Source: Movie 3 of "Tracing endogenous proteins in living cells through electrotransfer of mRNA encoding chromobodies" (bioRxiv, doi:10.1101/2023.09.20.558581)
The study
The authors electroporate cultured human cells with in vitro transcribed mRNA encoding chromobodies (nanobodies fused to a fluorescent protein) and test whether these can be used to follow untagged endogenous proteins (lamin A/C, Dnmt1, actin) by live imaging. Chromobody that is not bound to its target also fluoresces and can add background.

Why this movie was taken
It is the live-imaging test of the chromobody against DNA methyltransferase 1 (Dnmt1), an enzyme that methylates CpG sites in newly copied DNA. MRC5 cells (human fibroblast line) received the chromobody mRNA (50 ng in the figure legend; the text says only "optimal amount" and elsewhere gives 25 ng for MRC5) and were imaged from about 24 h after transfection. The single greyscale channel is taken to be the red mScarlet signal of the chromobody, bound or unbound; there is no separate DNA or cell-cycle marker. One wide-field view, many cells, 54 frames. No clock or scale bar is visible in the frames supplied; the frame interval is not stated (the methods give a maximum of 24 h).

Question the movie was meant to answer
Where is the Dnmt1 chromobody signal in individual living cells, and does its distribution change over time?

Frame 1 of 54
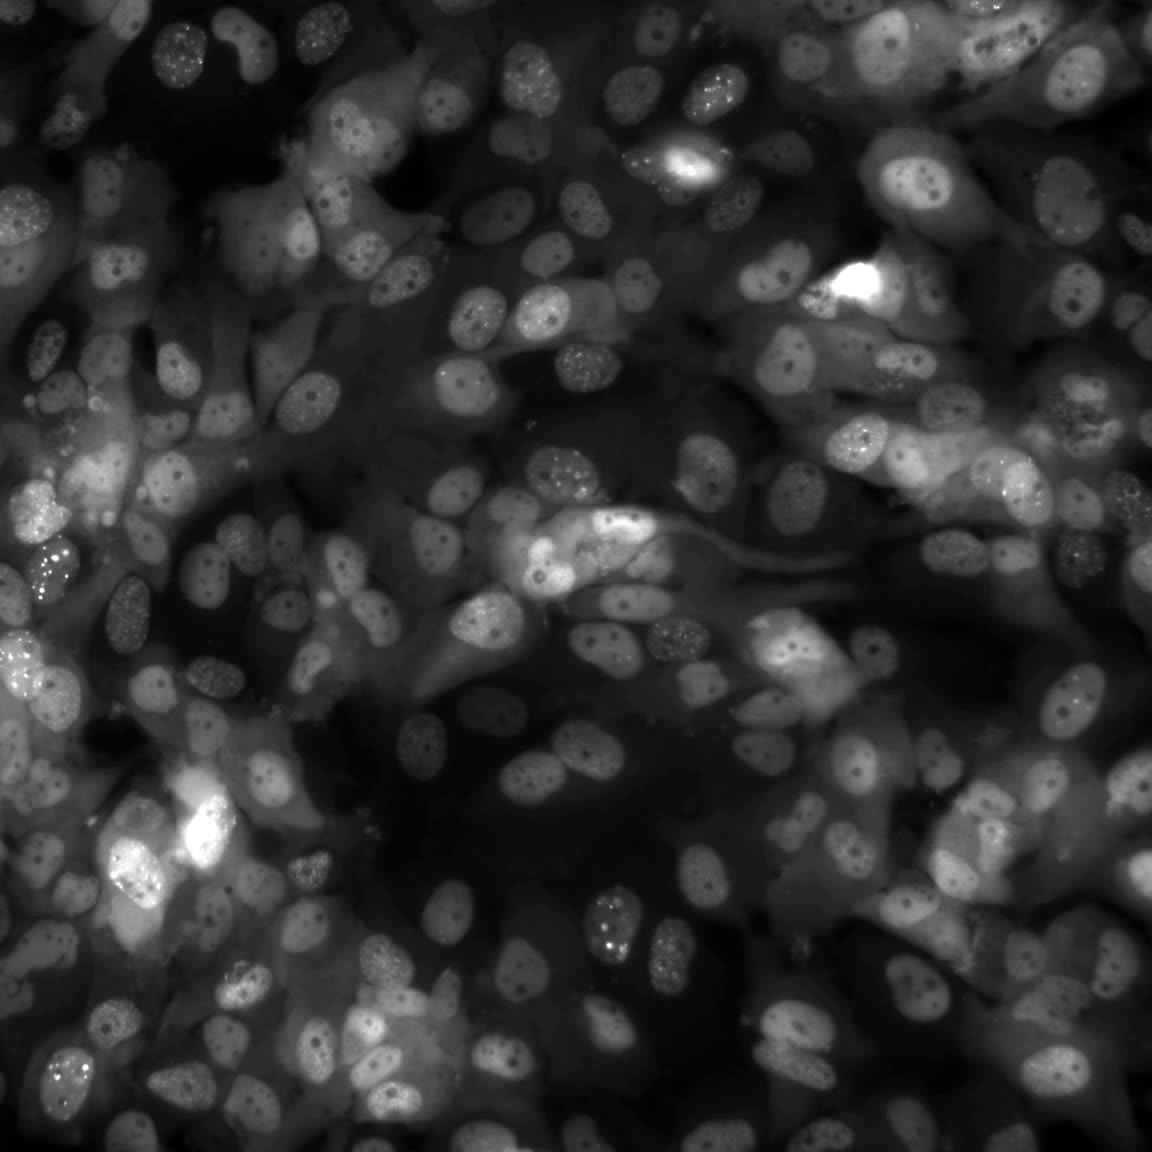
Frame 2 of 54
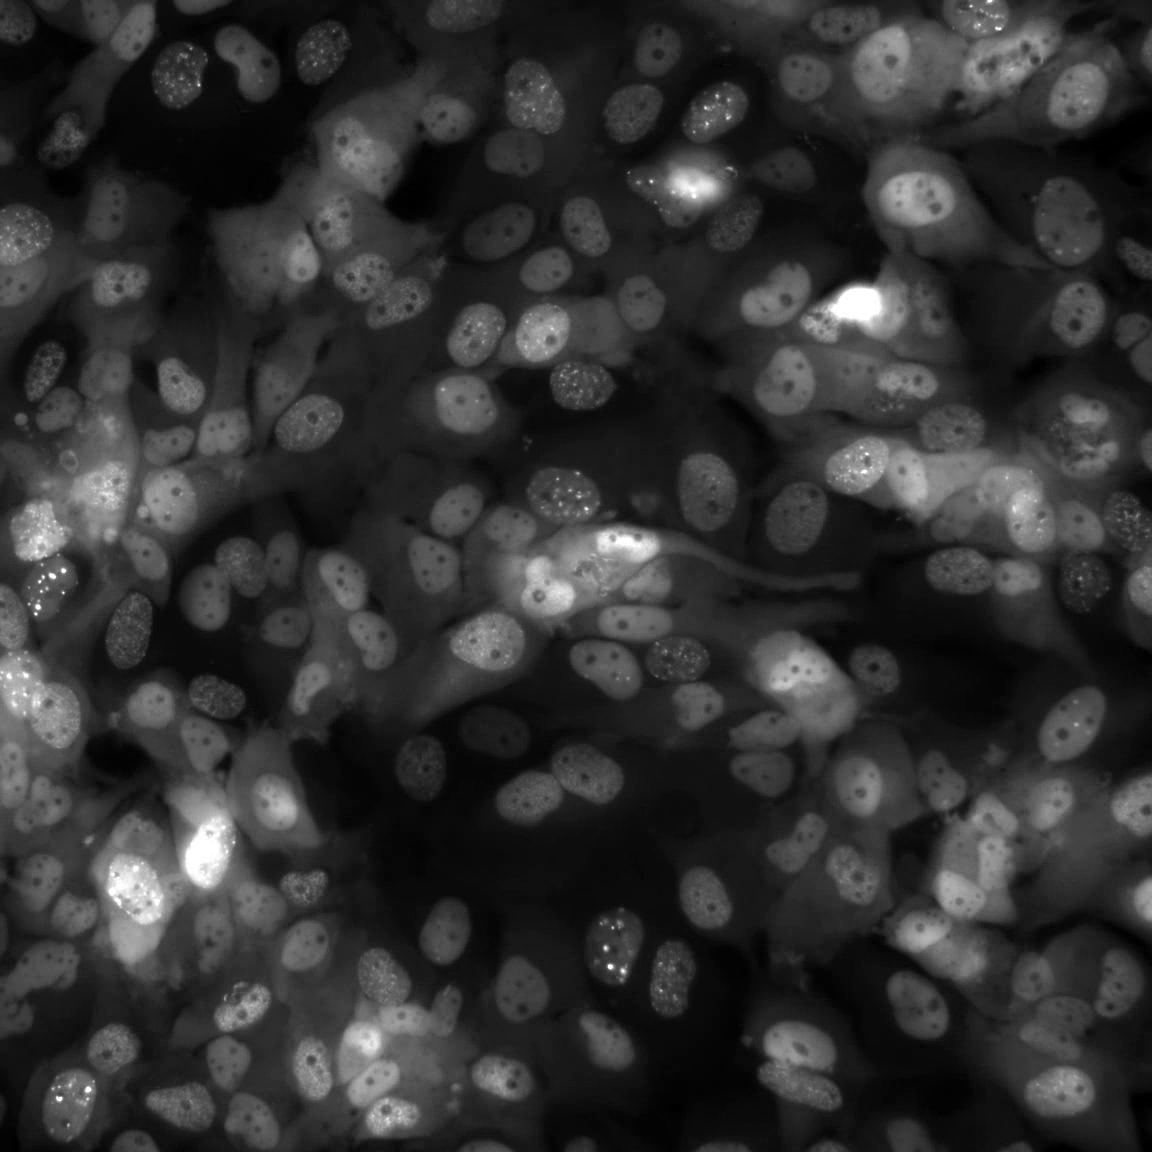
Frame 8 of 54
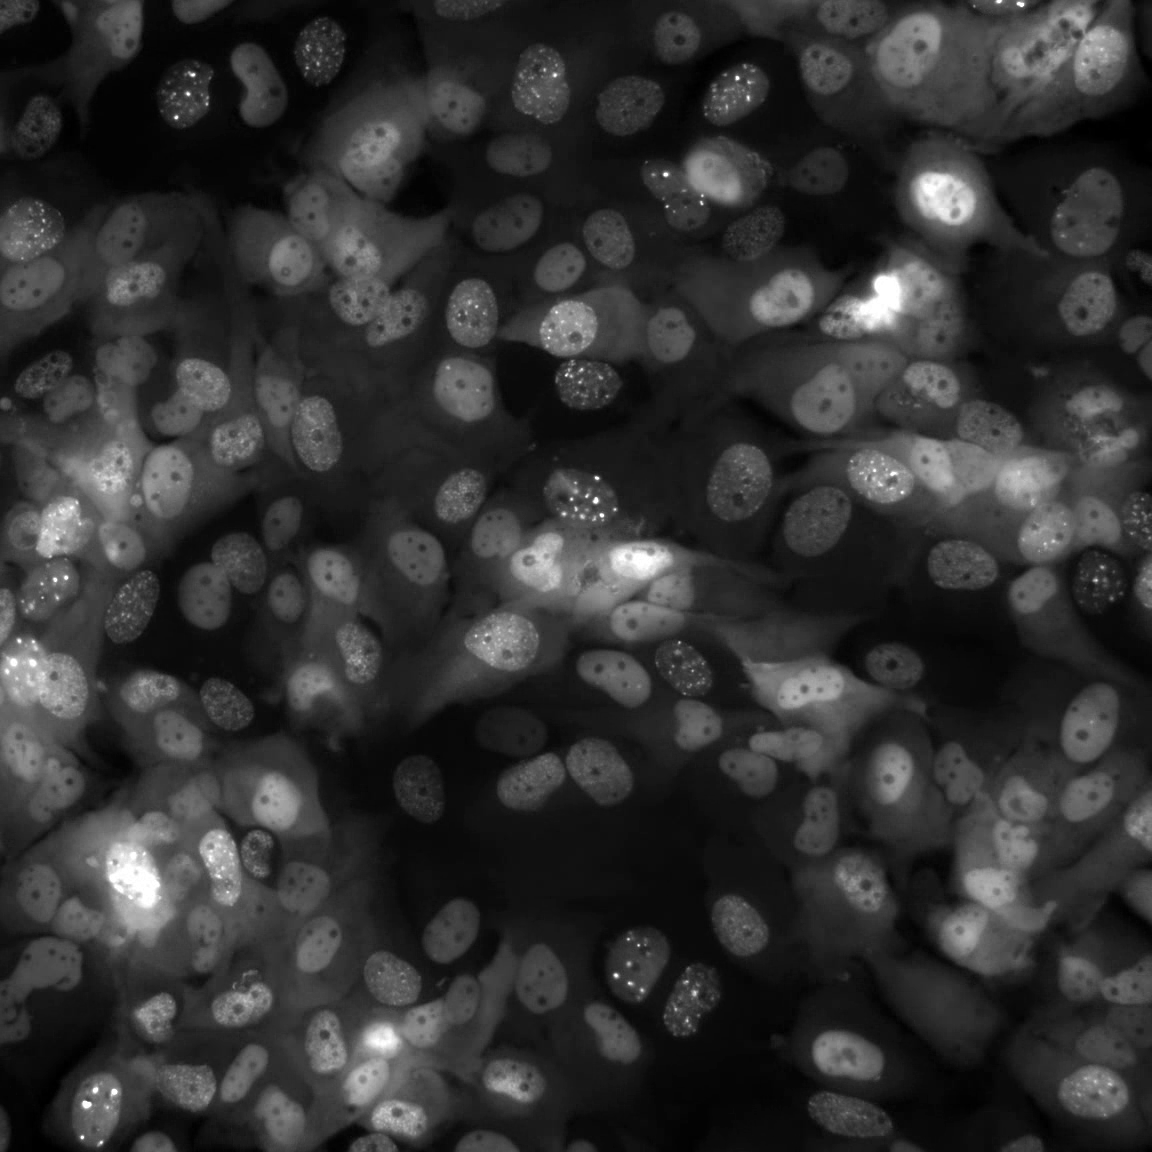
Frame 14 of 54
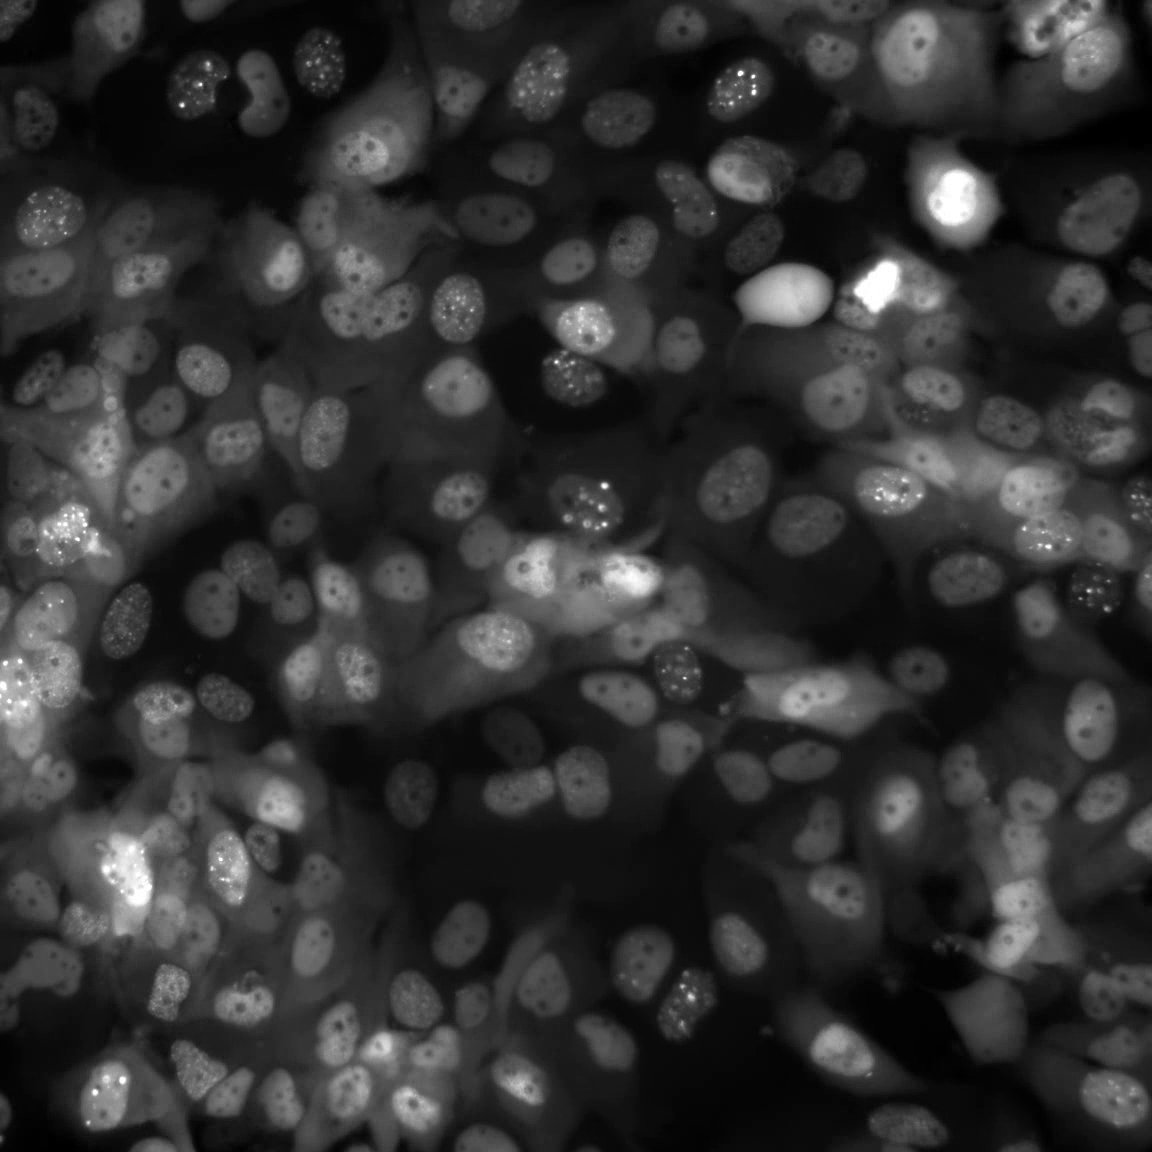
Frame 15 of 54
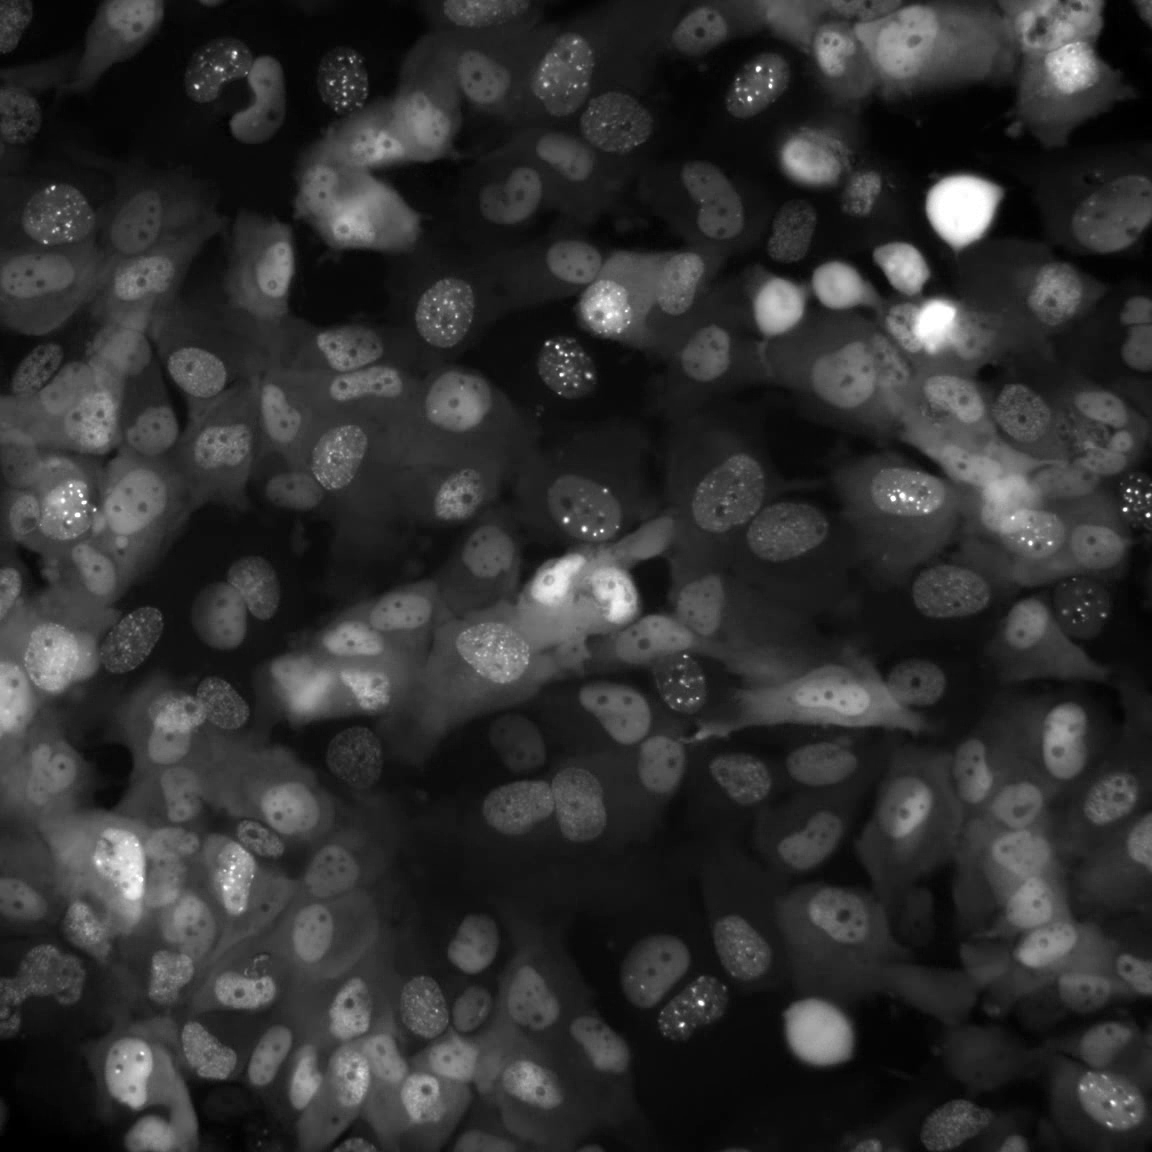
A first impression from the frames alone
A nucleus shows no Dnmt1 foci for the whole movie and then enters mitosis. This nucleus looks even with dark nucleoli in every frame I could follow. It then folds and rounds (about frames 46-52) and loses its boundary by frame 54, as expected of nuclear envelope breakdown. Nearby nuclei go from fine to coarse foci, or clear them, within the same span. If foci mark S phase, this cell had a focus-free premitotic period of about 50 intervals plus the gap. Two nearby nuclei that clear at about frames 22 and 30 also remain undivided at frame 54. Possible causes are a long G2, release from a G2 delay after electroporation, or an S phase whose foci were hidden by excess unbound probe.

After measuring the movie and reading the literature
A cell without replication spots divides after hours
One cell showed no Dnmt1 replication spots throughout the film and began dividing at the end, but the paper's own time labels put this at only about 4.5 to 5 hours, near the ordinary wait between DNA copying and division, although the start of that wait was not seen.

Dnmt1 gathers into spots while a cell copies its DNA and spreads evenly afterwards. The reader saw one nucleus stay even all film and then enter mitosis, and asked whether its wait was unusually long. Three tests that would settle this cannot be run: there is no replication marker, no untreated Dnmt1 movie, and the start of the wait lies before frame 1.

The observation holds. The nucleus keeps its nucleoli throughout, including the jump at 14-15, and loses its outline between 52 and 53. It scored as spot-free in 50 of 50 measured frames, apart from prophase texture late on. Neighbours with foci scored 0.13-1.18. Added spots of 20% contrast were detected; 10% was marginal, so faint early-S foci are not excluded.

Of 10 mitotic entries found by eye, 8 lacked clear foci from frame 1 and 2 began with a few spots and lost them. Two of the eight are dim and uncertain. Only the target and one top-right cell were followed even for 47 or more frames.

Time is the main argument. The source figure shows this nucleus's neighbours with printed minutes. Six of eight panels fit 5 minutes per frame; the two earliest do not. Fifty-odd intervals are then about 4.3 hours, or about 5 with the jump, which looks like 8-12 missing steps. Human G2 measured from loss of PCNA foci averages 3.4-4.0 hours and varies widely (PMC6423720), in other cell lines.

Several measurements go against calling this ordinary. The value is a lower limit above those means. The only two cells with both ends visible took about 20-25 minutes and 45 minutes to 1.8 hours. A short film favours short waits, and one lingering spot may not mean S phase, but neither excuse was tested. One mitosis lasted about 100 minutes and another ended irregularly. Fig. 3B shows that high probe doses give even nuclei, so masking is possible, although a brighter neighbour shows foci clearly.

The comparison with cleared, undivided neighbours fails: the clearest lost its spots at frames 32-36, only 1.5-1.8 hours before the end.

An unexceptional G2 is the best reading, about 70%; an abnormal or induced delay about 17%; hidden S phase about 9%. These are judgements. What is seen is one spot-free nucleus entering mitosis; phase and cause are inferred. The paper does not report this cell. Fig. S2 has a HeLa cell without evident foci dividing. Nothing new in principle remains. The unannounced jump at 14-15 affects any timing taken across it.

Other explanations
1. Abnormally long or electroporation-delayed G2, about 17%. For: lower limit above published means; 2 of 2 complete intervals in this film shorter; slow M6, abnormal M7. Against: published G2 is variable; most mitoses proceed; no untreated baseline, so cause is untestable.
2. S phase hidden by unbound probe, about 9%. For: Fig. 3B MRC5 nuclei at 100-200 ng look even and lack foci; early-S foci under 10-20% contrast would be missed, above all in f12-14. Against: brighter C shows foci at 0.32-0.65; M7 (median 100-151) shows spots; coarse late-S foci, expected before mitosis, would be well above the limit. Free-probe level in the target was not measured.
3. Cell swap at 14-15, about 2%. Against: nucleoli, position and neighbours match.
4. Rounding is death and not mitosis, about 2%. Against: prophase-like change and spread of probe as in cells that then divided. The film ends at f54, so division of the target is not seen.
Reader's undivided cells: C fades gradually, last spots f32-36, not f22; undivided for 18-22 intervals, 1.5-1.8 h, no evidence of delay. The other cell was not identified.

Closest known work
Nearest: PMC6423720 (opened in passages). Same: G2 scored from focus loss to envelope breakdown in single cells, 3.4-4.0 h mean, variable. Differs: PCNA reporter, RPE/U2OS/H9, 113-130 cells per line, both ends seen.
PMC12873607 (opened in passages): DNMT1-Halo more bound in mid S, more mobile in G2; cites older GFP-Dnmt1 work suggesting G2 chromatin binding. Differs: single-molecule tracking in U2OS.
PMC5077699, PMC5464964, PMC3307489 (abstract openings only): variable G2; PCNA as reporter; Dnmt1 complexes mainly in S.
Left as new: nothing in principle; only an example with a chromobody in MRC5.

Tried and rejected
Automatic tracking lost or merged the target; hand-placed seeds with local segmentation used, with fallback discs in some frames. Nuclear area as a phase clue: rejected, the segmentation caps area and S-phase A and C have similar values. Brightness over time: rejected. 24 h / 54 = 27 min per frame: rejected by Fig. 4A. Figure TIFF not in sandbox, so matching is by eye. M3a and M4 too dim for a firm score. Searches did not return the older GFP-Dnmt1 G2 papers.

